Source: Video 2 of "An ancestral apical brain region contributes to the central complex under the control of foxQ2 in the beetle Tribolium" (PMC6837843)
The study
The authors ask which cells of the developing beetle head express the transcription factor Tc-foxQ2, where these cells end up, and what the gene does in brain development. They made a CRISPR/Cas9 enhancer-trap line (foxQ2-5'-line) in which EGFP reports Tc-foxQ2 expression, and used fixed embryos, RNAi and live imaging.

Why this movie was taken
To follow the marked cells in one living embryo and compare with fixed specimens. It is a light-sheet recording at 40X, dorsal view, single panel, shown in grey; bright signal is taken to be EGFP. No RNAi is mentioned for it. Embryos were either homozygous foxQ2-5'-line or crossed to a glia reporter line (AGOC #6); which applies here is not stated. Recording began around the start of germband retraction, with one time point every 60 min; each is apparently held for several movie frames. No clock or scale bar is visible. Anterior is probably up, as in the related figure.

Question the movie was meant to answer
How do the position, shape and arrangement of the EGFP-marked cells change, if at all, as the embryo develops?

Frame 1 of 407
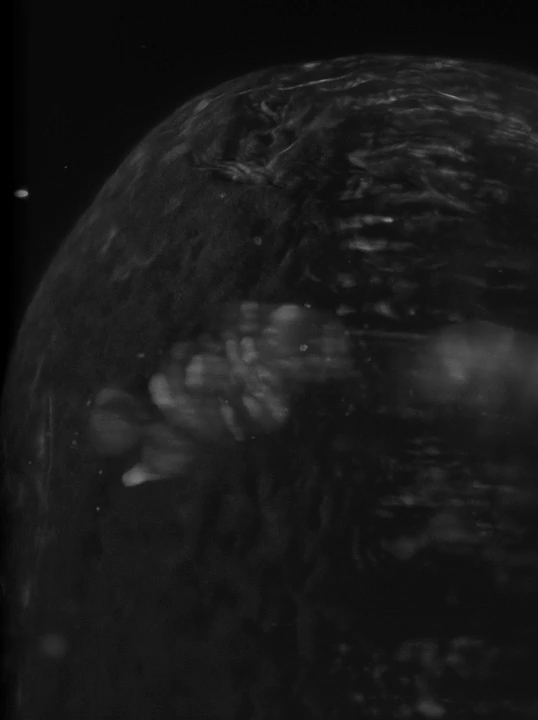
The embryo is building its brain from the anterior head neuroectoderm, an epithelium on each side of the midline. In insects, neuroblasts leave this layer and divide asymmetrically, producing neurons and glia whose fibres assemble the brain's neuropils. Tc-foxQ2 encodes a forkhead transcription factor active in part of this anterior tissue. In Tribolium it is also expressed in the buds of the labrum, or upper lip, and beside the future mouth (PMC5592812), so the marked tissue need not all be brain. The enhancer trap makes such cells produce EGFP, which is stable and can also mark cells or progeny that have recently stopped expressing the gene. It therefore serves as a short-term lineage tracer, and following one embryo can show whether marked cells move or rearrange, which fixed specimens only suggest.

Around the onset of germband retraction, one marked group already forms an oblique band of closely packed cells inside the anterior end of the egg. Several cells are elongated and lie roughly side by side, as columnar neuroectodermal cells or their progeny might; neuroblasts cannot be identified from shape alone. A second, blurred signal at a similar level is probably the partner group across the midline, deeper or out of focus. A thin streak between them could be a process, but scattered light could also produce it. The faint surrounding texture probably comes from yolk and extraembryonic tissue.

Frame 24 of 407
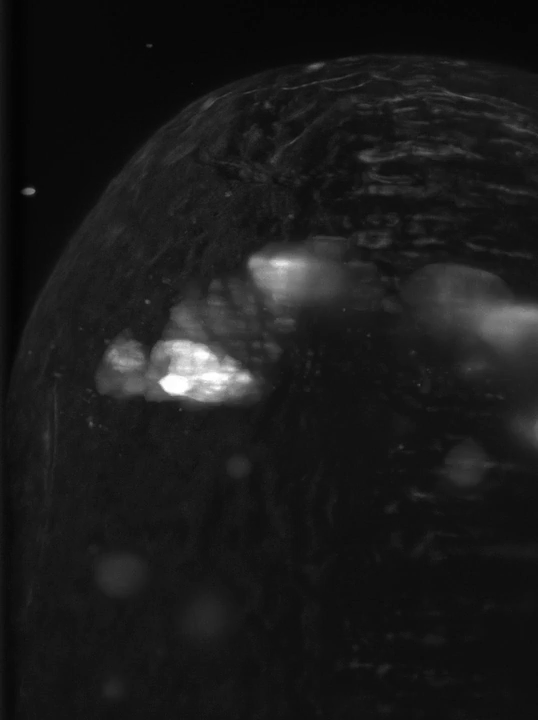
The marked head tissue is moving toward the anterior pole while its single band resolves into separate groups. The whole band and its partner across the midline shift forward together, which points to movement of the head as a whole, probably as part of the reshaping that accompanies germband retraction, rather than individual cells migrating. The posterior-lateral end moves farther and swings inward, so the tissue also deforms.

EGFP rises most at that end: one bright cell at the start is now part of a compact, strongly labelled cluster. Its neighbours probably have stronger foxQ2 enhancer activity or are accumulating stable EGFP; crowding or a change in depth could add to the brightness, and no divisions can be resolved. A second bright group emerges at the anterior-medial end, while the cells between stay comparatively dim. Farther laterally, cells that briefly surrounded a dark centre, perhaps unmarked cells or a fold, have drawn together.

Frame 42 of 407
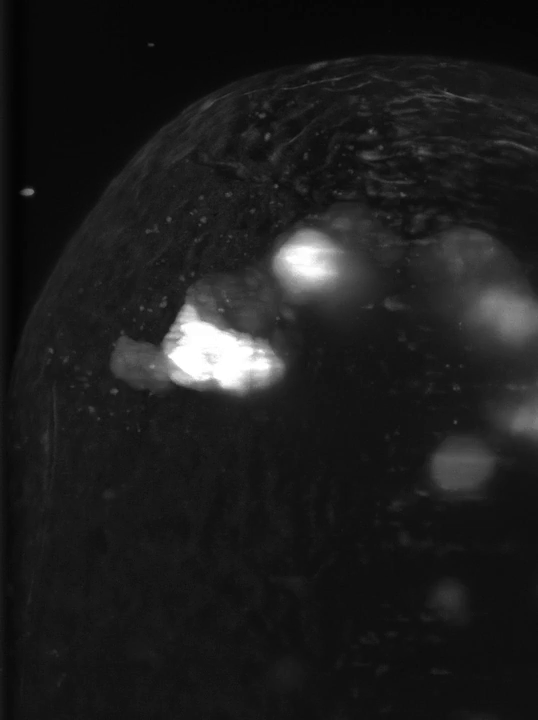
The marked head tissue is sharpening into domains with very different EGFP levels as it keeps shifting inward and slightly forward. In the posterior-lateral cluster, strong signal spreads from a few cells through nearly the whole group, then extends along its anterior-lateral edge. More cells are probably accumulating EGFP from an active foxQ2 enhancer, although saturation hides individual cells and any divisions. The small group beside it dims, so a uniform rise in brightness cannot explain the pattern; its enhancer activity may be falling, or its cells may be sinking deeper.

The anterior-medial group becomes compact and rounded. Its distance from the lateral cluster hardly changes, so the two are set apart mainly by the faint, less distinct cells between them rather than by migrating away from each other. The partner tissue also shifts slightly forward, again favouring head-wide morphogenesis. The isolated round bodies behind the head change position between time points and are probably drifting in the yolk, perhaps as vitellophages or yolk globules.

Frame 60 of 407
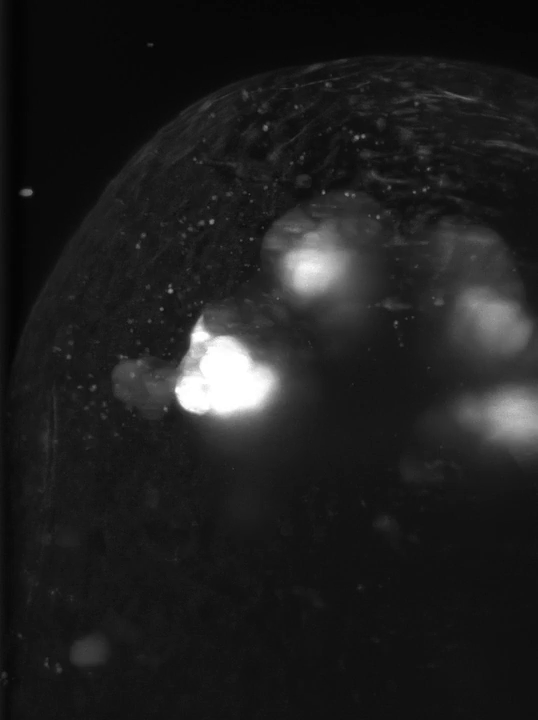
The strongly marked posterior-lateral group is changing from a broad, angular sheet into a compact mass of rounded lobes. A cleft first sets off a small lateral lobe; the larger mass then rounds up, while the strip along its anterior-lateral edge narrows to a point. Cells leaving the neuroectoderm and packing into the brain beneath, perhaps as neuroblasts with their progeny, could produce this change, but saturation hides single cells, so folding or tilting of the tissue remains possible.

The forward shift has stopped on this side: this cluster moves slightly backward and toward the midline. The partner groups also edge medially, and both the anterior and posterior ones are now distinct, so the two-domain pattern is bilateral. The two sides draw closer together, which a simple drift of the embryo would not produce; head-wide morphogenesis probably brings the lobes together.

The anterior-medial core dims and blurs while a fainter dome of tissue emerges in front of it. The dome is probably an early labral bud rather than brain: in the study's companion recording the matching paired groups grow forward as the labrum. The core may be tissue at the base of the bud or beside the future mouth, where foxQ2 is also expressed (PMC5592812). Its dimming could reflect sinking or falling EGFP.

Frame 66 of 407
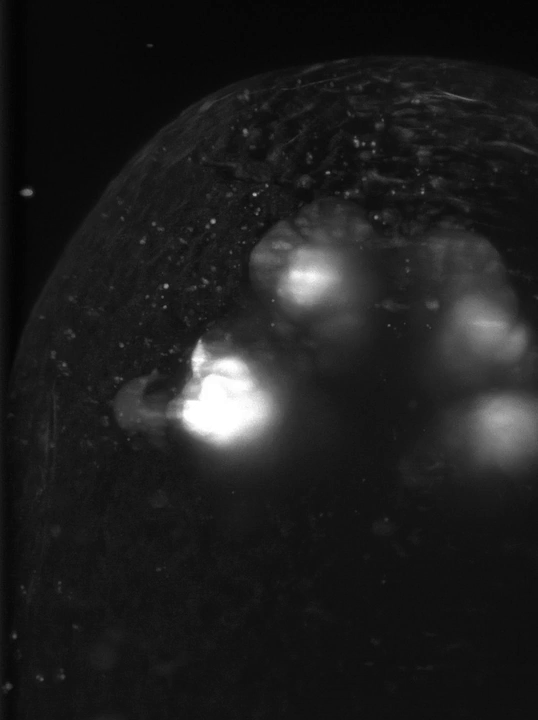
The two marked domains on each side are now being pulled apart along the head axis. The strongly labelled lateral cluster moves backward much farther than the anterior-medial core, and the partner pair also spreads slightly. Uneven movement of the head tissue, rather than a shift of the whole embryo, best explains this, although a tilt of the head could contribute.

The cluster's lobes merge into a rounder, softer-edged mass with a dimmer, layered front. This fits cells packing deeper, but the cleft that set off the small lateral lobe did not last, so it is weak evidence for a separating cell group. The pointed strip remains attached as a narrow spindle. Beside it, the faint lateral group opens into a crescent around a dark hollow, joined to the cluster by a thin bridge, probably tissue stretched as the cluster moves away or a fold opening.

The faint dome around the anterior core widens laterally and shows separate lobes. The core itself dims little further, so continued sinking is unproven.

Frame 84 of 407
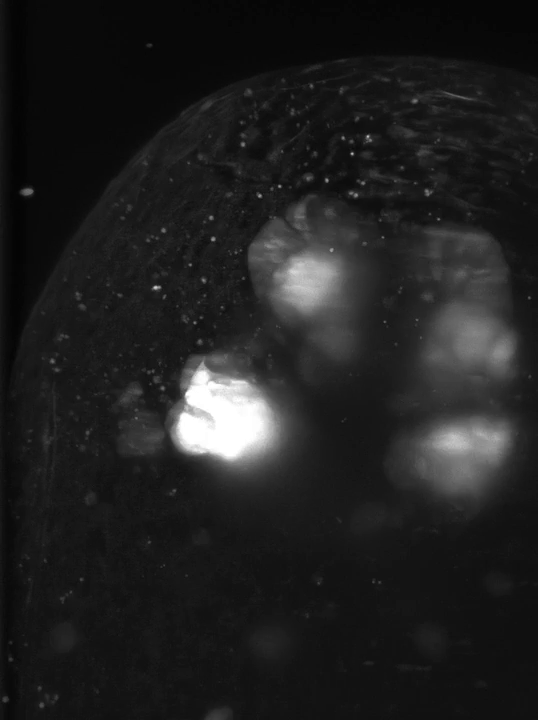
The two brain halves keep converging, but unevenly: the posterior partner cluster swings strongly toward the midline, its anterior neighbour less, while the near-side groups barely shift sideways. The partner cluster also sharpens and reveals a faint medial flank, so a slight roll of the head, bringing that side into better view, probably adds to real tissue convergence.

The near-side cluster becomes broader and more lobed. Its spindle bends, thickens and shortens into a small peak against the main mass, as if these cells were being drawn in, though a change in viewing angle could also shorten them. A cleft again sets off a lateral lobe, and weakly marked tissue caps the front.

The bridge to the faint lateral group is lost and that group breaks into dim patches. Because the cluster has widened toward it, my earlier idea of stretching looks unlikely; folding, sinking or fading EGFP fits better. Behind the anterior core, a dim medial extension becomes clearer, perhaps weakly marked progeny or deeper tissue.

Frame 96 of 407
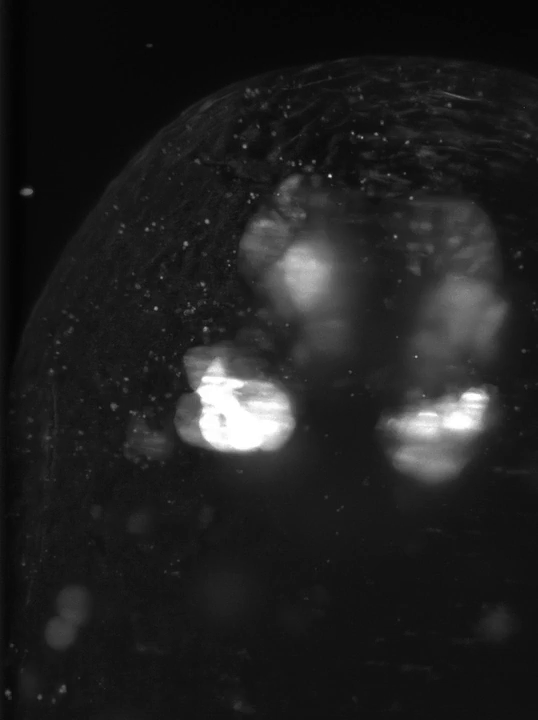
The posterior marked clusters continue to close on the midline, and the near-side cluster now joins in: its medial edge advances, mostly at the last time point, while its partner also moves inward and forward. Because the two sides move toward each other, tissue convergence explains this better than a head roll alone.

The partner cluster resolves into a strongly labelled anterior strip with a lateral knob and a dimmer posterior lobe. On the near side, dimmer lobes in front of and lateral to the bright core become distinct, so each cluster probably contains cell groups with different EGFP levels, from unequal enhancer activity or dilution in progeny. The fine horizontal stripes are probably light-sheet shadows, not fibres.

Both clusters gain sharper edges, suggesting they now lie nearer the dorsal surface; the softening I linked to deeper packing was probably partly optical. The anterior groups shift slightly forward, and the dome lengthens and splits into clearer lobes, as expected of a labral bud beginning to grow out from the head.

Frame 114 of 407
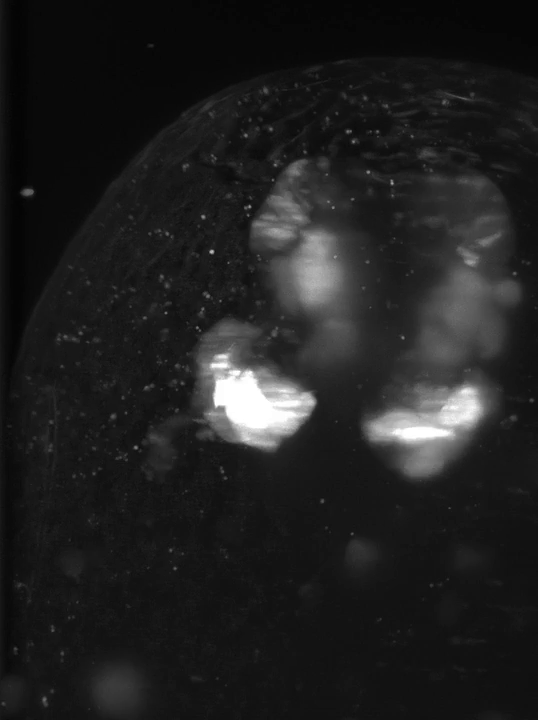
The posterior marked clusters are closing on the midline as the two brain halves converge, and the gap between them falls by nearly half. The partner cluster advances first, the near-side cluster follows, and both then slow. All the anterior tissue shifts slightly toward the partner side without narrowing its own gap, so the head probably rolls or drifts. The partner cluster moves against that shift, which makes real tissue convergence more likely and confines it mainly to the posterior groups.

Both clusters taper toward each other, the near one becoming a wedge. The tips are broad, so they are probably packed cells or tilted tissue rather than single axons; no fibre visibly crosses the gap. Within the near cluster, the strongest EGFP narrows to an oblique band between dimmer lobes, perhaps through rearrangement or dilution in progeny.

The domes extend forward, probably as the labral buds grow out. A faint strand again links the lateral patch to the near cluster, so the bridge I called lost may only have been out of view.

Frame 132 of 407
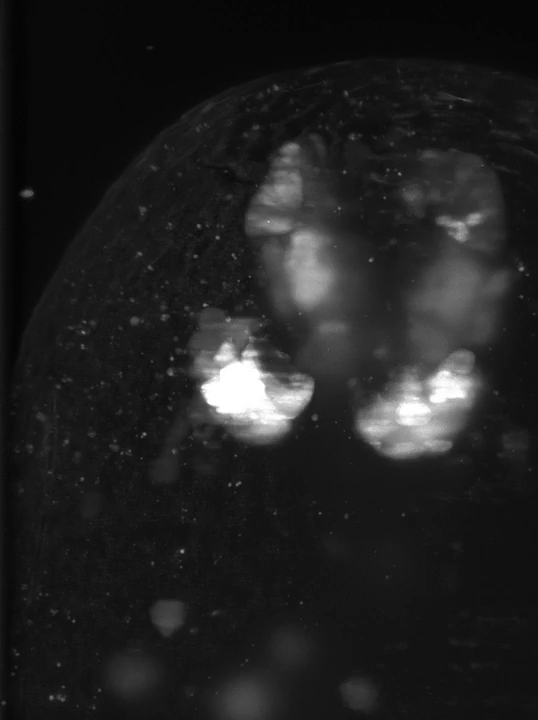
The posterior clusters have nearly stopped closing on the midline and are now rearranging internally. The gap between them narrows only slightly, while the partner cluster moves forward and becomes more level with the near one. Its medial taper rounds into a broad, lobed edge, so the earlier point was probably tilted or folded tissue rather than the start of an outgrowth toward the midline. No fibre is visible between the two sides.

In the partner cluster, the continuous strong strip breaks into a lateral knob, a central focus and a weaker posterior rim. On the near side, the oblique band thickens into a compact lateral mass with small anterior peaks. Groups of strongly expressing cells are probably being sorted or folded among weaker neighbours, although rotation could expose different layers and saturation hides divisions.

The domes lengthen slightly forward, consistent with continuing labral outgrowth, and a small, strongly marked, branched-looking cell group sharpens in the partner dome. The strand to the lateral patch persists, now as a faint oblique trail, supporting a real tissue link.

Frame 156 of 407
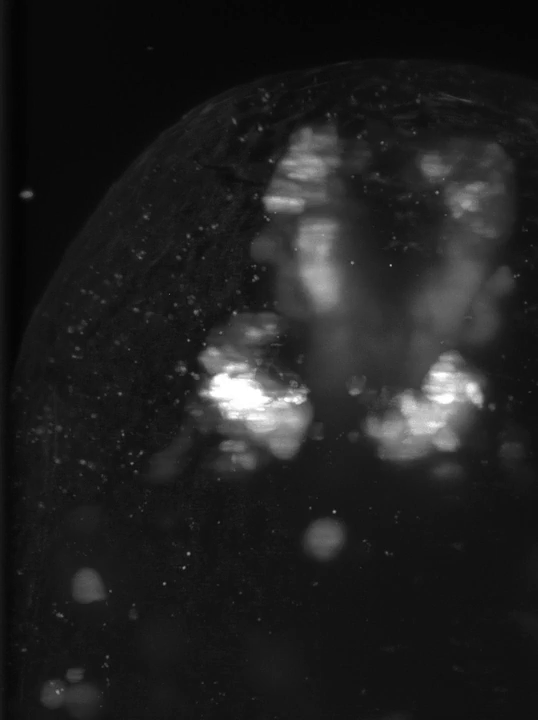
The posterior clusters have stopped converging and are breaking up at their edges: the gap no longer narrows, and on the partner side the medial edge draws back slightly. Small rounded bodies appear along the partner's medial rim, and one, dim with a bright outline, lasts about two time points. A brilliant clump then appears at the back of the near cluster and is gone a time point later. Such short-lived bodies are probably dying cells or EGFP-filled fragments being cleared, since cell death commonly accompanies brain formation in other insects. Rounded dividing cells, or cells moving through depth, could look similar.

The continuous partner strip becomes separate lobes, and strong EGFP in the near cluster covers a smaller area by the end. Lower enhancer activity, dilution in progeny or loss of bright cells could all contribute.

The anterior core becomes a narrower rod, and the dome ahead of it extends forward and medially. More cell groups stand out in the partner dome, so anterior reshaping continues while posterior convergence pauses.

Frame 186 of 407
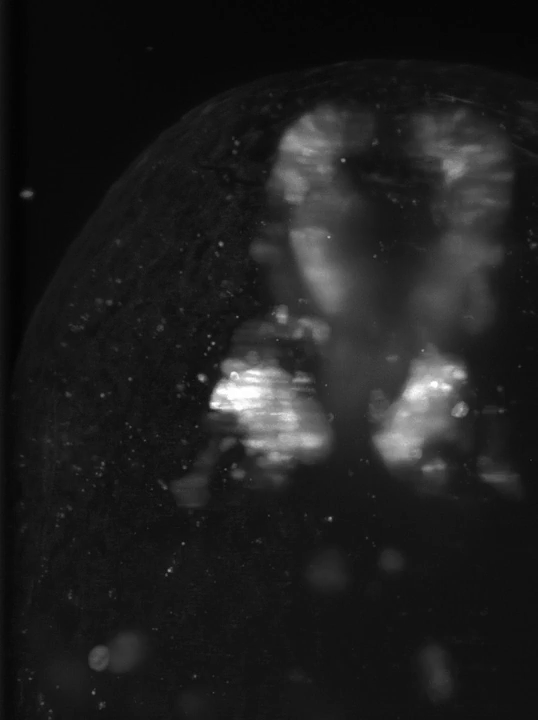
The posterior clusters are compacting as small rounded bodies come and go at their edges. The partner cluster changes from loose lobes into a firmer-edged band, slanting from posterior-medial to anterior-lateral. Its medial rim bodies vanish, a group appears laterally and disappears a time point later, and a single bright-outlined body is there at the end. Repeated short-lived bodies strengthen the idea of dying cells or fragments being cleared, though movement through depth remains possible.

Convergence was only paused: the near cluster's medial edge advances again late in the interval, narrowing the gap modestly. Strong EGFP in that cluster is less concentrated laterally, suggesting mixing or changing expression. A small, strongly marked arc forms at its front, while the anterior core tapers back and toward the midline, bringing these groups closer.

The domes extend forward and curve medially, consistent with continuing head morphogenesis. The lateral patch sharpens behind its cluster and a matching patch emerges opposite, so this is probably a bilateral cell group.

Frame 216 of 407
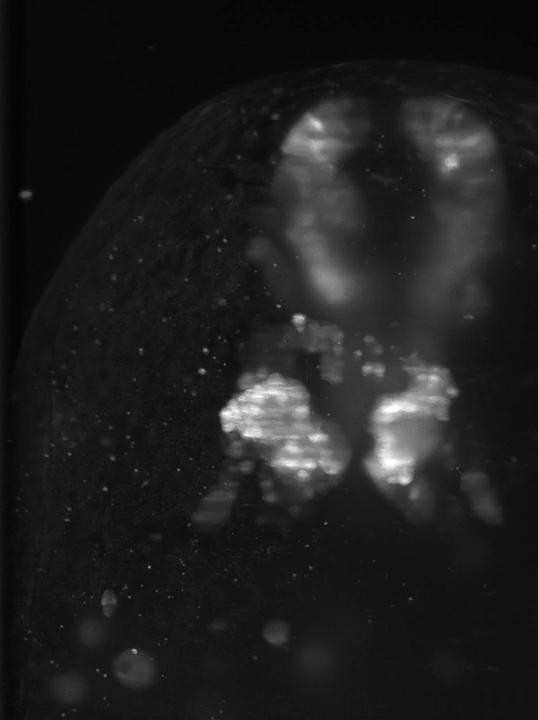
The posterior brain halves are converging again, with both medial edges advancing gradually until the gap is less than half what it was. The lateral patches move inward too, on opposite sides, which supports real bilateral tissue convergence over a roll of the head. They sharpen into oblique, elongated groups, strengthening their identity as a matched pair.

The partner cluster changes from a band into a crescent of strongly labelled cells around a smoother, dimmer, laterally open interior. The near cluster notches into anterior-lateral and posterior-medial lobes, with a similar smooth area medially. These areas could be EGFP-filled fibres collecting beside cell bodies, but deeper, out-of-focus cells would look the same.

The near-side arc extends backward into a hook, while one body in front of the partner cluster becomes several. Because this group persists, it is probably a matching set of cells emerging or dividing, rather than debris. The anterior cores blend into smooth columns continuous with the domes, whose bright cell groups become more distinct.

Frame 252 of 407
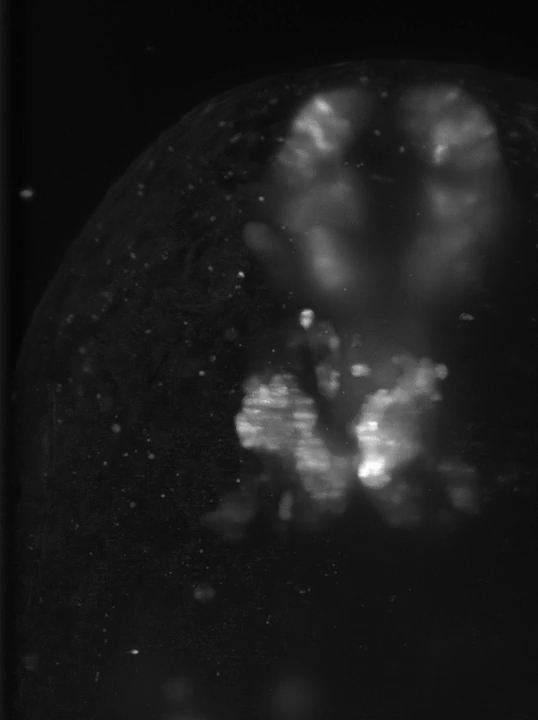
The posterior brain clusters have nearly met at the midline, turning into mirror-image oblique bands that form a V open toward the front. The near cluster's lateral edge moves inward much farther than its medial tip, and its rear lobe thins into a narrow stalk. Its marked tissue is therefore narrowing and turning as well as translating, although a change in tilt could contribute. The lateral patches also continue inward but blur, perhaps sinking.

At the near cluster's medial notch, a bright body appears, becomes several bright-outlined bodies, and is gone one time point later, leaving a straighter edge. This fragmentation strengthens the case for cell death and clearance. The near cluster's smooth medial area does not persist, weakening its interpretation as fibres. In the partner cluster, strong EGFP concentrates posteriorly while the anterior-lateral arm dims, suggesting unequal enhancer activity.

The domes divide into distinct front and rear lobes. Their forward growth and paired shape support the labrum, which requires foxQ2 in Tribolium (PMC5592812), rather than the brain.

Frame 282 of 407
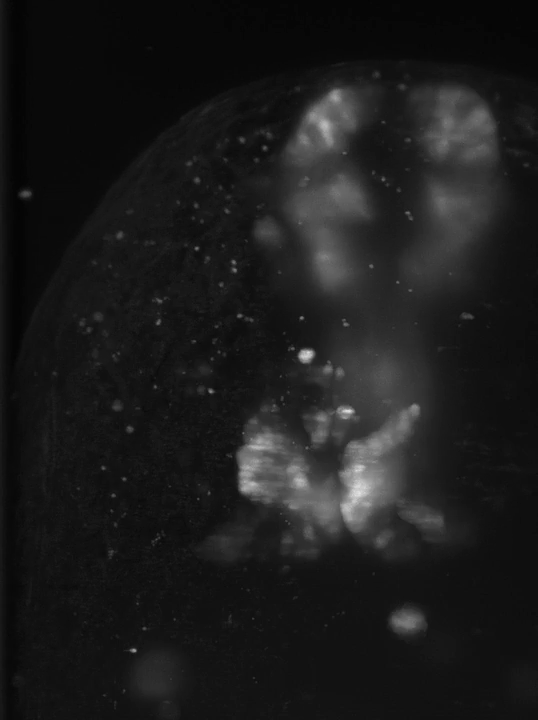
The brain is moving backward as a unit, away from the two anterior domes, while its halves continue closing. Both posterior clusters, the small groups in front of them and the lateral patches slide back steadily by a similar amount, but the domes stay almost still. This fits head morphogenesis carrying the brain away from more anterior tissue, and strengthens the idea that the domes belong to the labrum. The bright body ahead of the near cluster persists and keeps pace, so it is probably attached brain tissue rather than drifting debris.

The remaining convergence comes mostly from the partner side: its cluster, arm and lateral patch move medially while the near cluster's lateral edge holds. The small anterior groups now lie almost side by side.

The partner's posterior EGFP focus spreads into a more even band. The near stalk blurs into faint, smooth signal reaching the partner cluster, perhaps early commissural fibres, though deeper, out-of-focus cells could look the same.

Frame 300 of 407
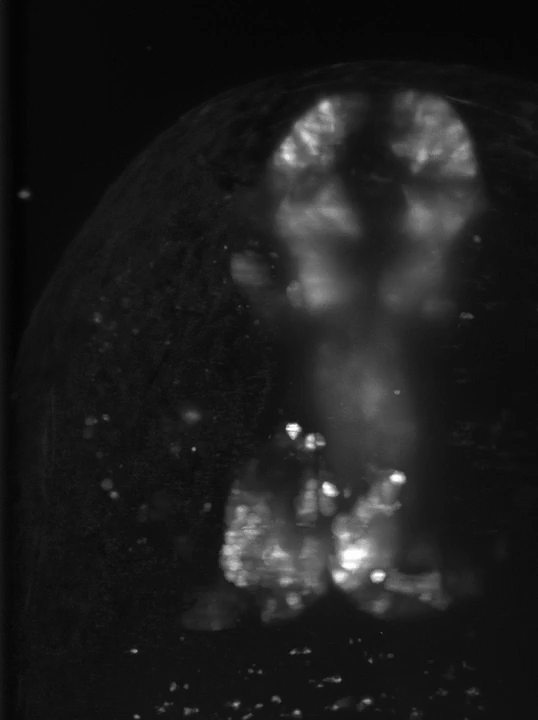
The brain suddenly moves backward, probably as the extraembryonic membranes begin to withdraw. The clusters, midline groups and lateral patches slip only slightly at first, then jump back together by about half the width of a cluster at the last time point. The labral domes do not follow that jump, but they do move: they swing toward the partner side one time point earlier and then back the other way, so the whole head is being pulled about. In the same hour the fine specks beside the head fall to about half, while many appear behind the brain. If these lie in or beneath the serosa, its contraction could sweep them backward. In other Tribolium embryos the membranes open at the anterior-ventral side and the contracting serosa pulls them up over the back (PMC4786423). No membrane is labelled here, so this remains inferred.

The near cluster changes from an oblique band into a squarer block with rounded cell bodies along its lateral edge. In the partner cluster, EGFP concentrates in a posterior-medial focus. Bright bodies at its edges may be dying cells, or cells coming into better view.

A narrow dark gap now separates the two halves, so the faint signal I suggested might be commissural was more likely out-of-focus cell tissue.

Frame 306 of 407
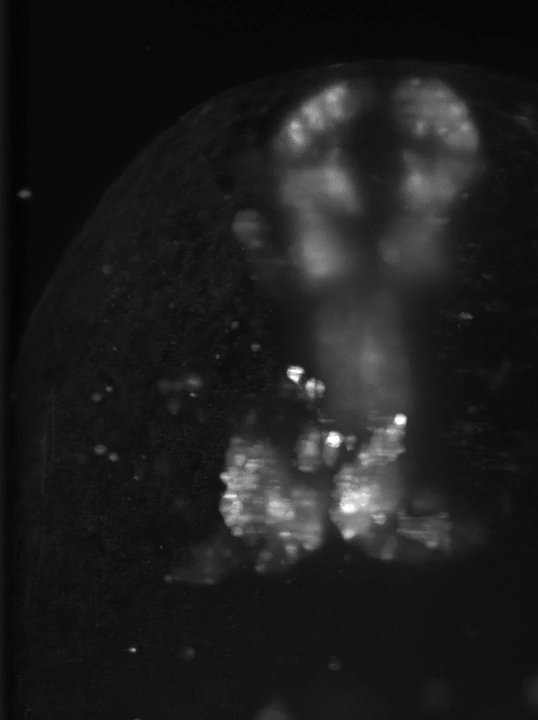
The brain springs forward again, almost cancelling its sudden backward move. The posterior clusters, the small anterior groups and the partner-side lateral patch advance by almost the same distance, so the marked brain moves largely as a unit. The domes and the bodies in the nearby yolk follow by a smaller amount, which shortens the space between brain and domes. A one-hour recoil fits tension that builds and is then released as the extraembryonic membranes tear and retract. The study's companion recording shows a smaller backward step followed by a forward one just as small bodies over the yolk disappear, so this is probably a normal stage rather than an accident in one embryo; early muscle contraction could contribute. The crowd of specks behind the brain is gone and those beside the head do not return, in keeping with a withdrawn membrane, though a depth change could also hide them.

The clusters keep their outlines and the midline gap stays open. The partner's intense focus becomes less saturated, and a bright body at its lateral edge dims. The teardrop-shaped body and its neighbours ahead of the near cluster keep their arrangement, so they are probably attached cells; the teardrop's tapered end could be a short process.

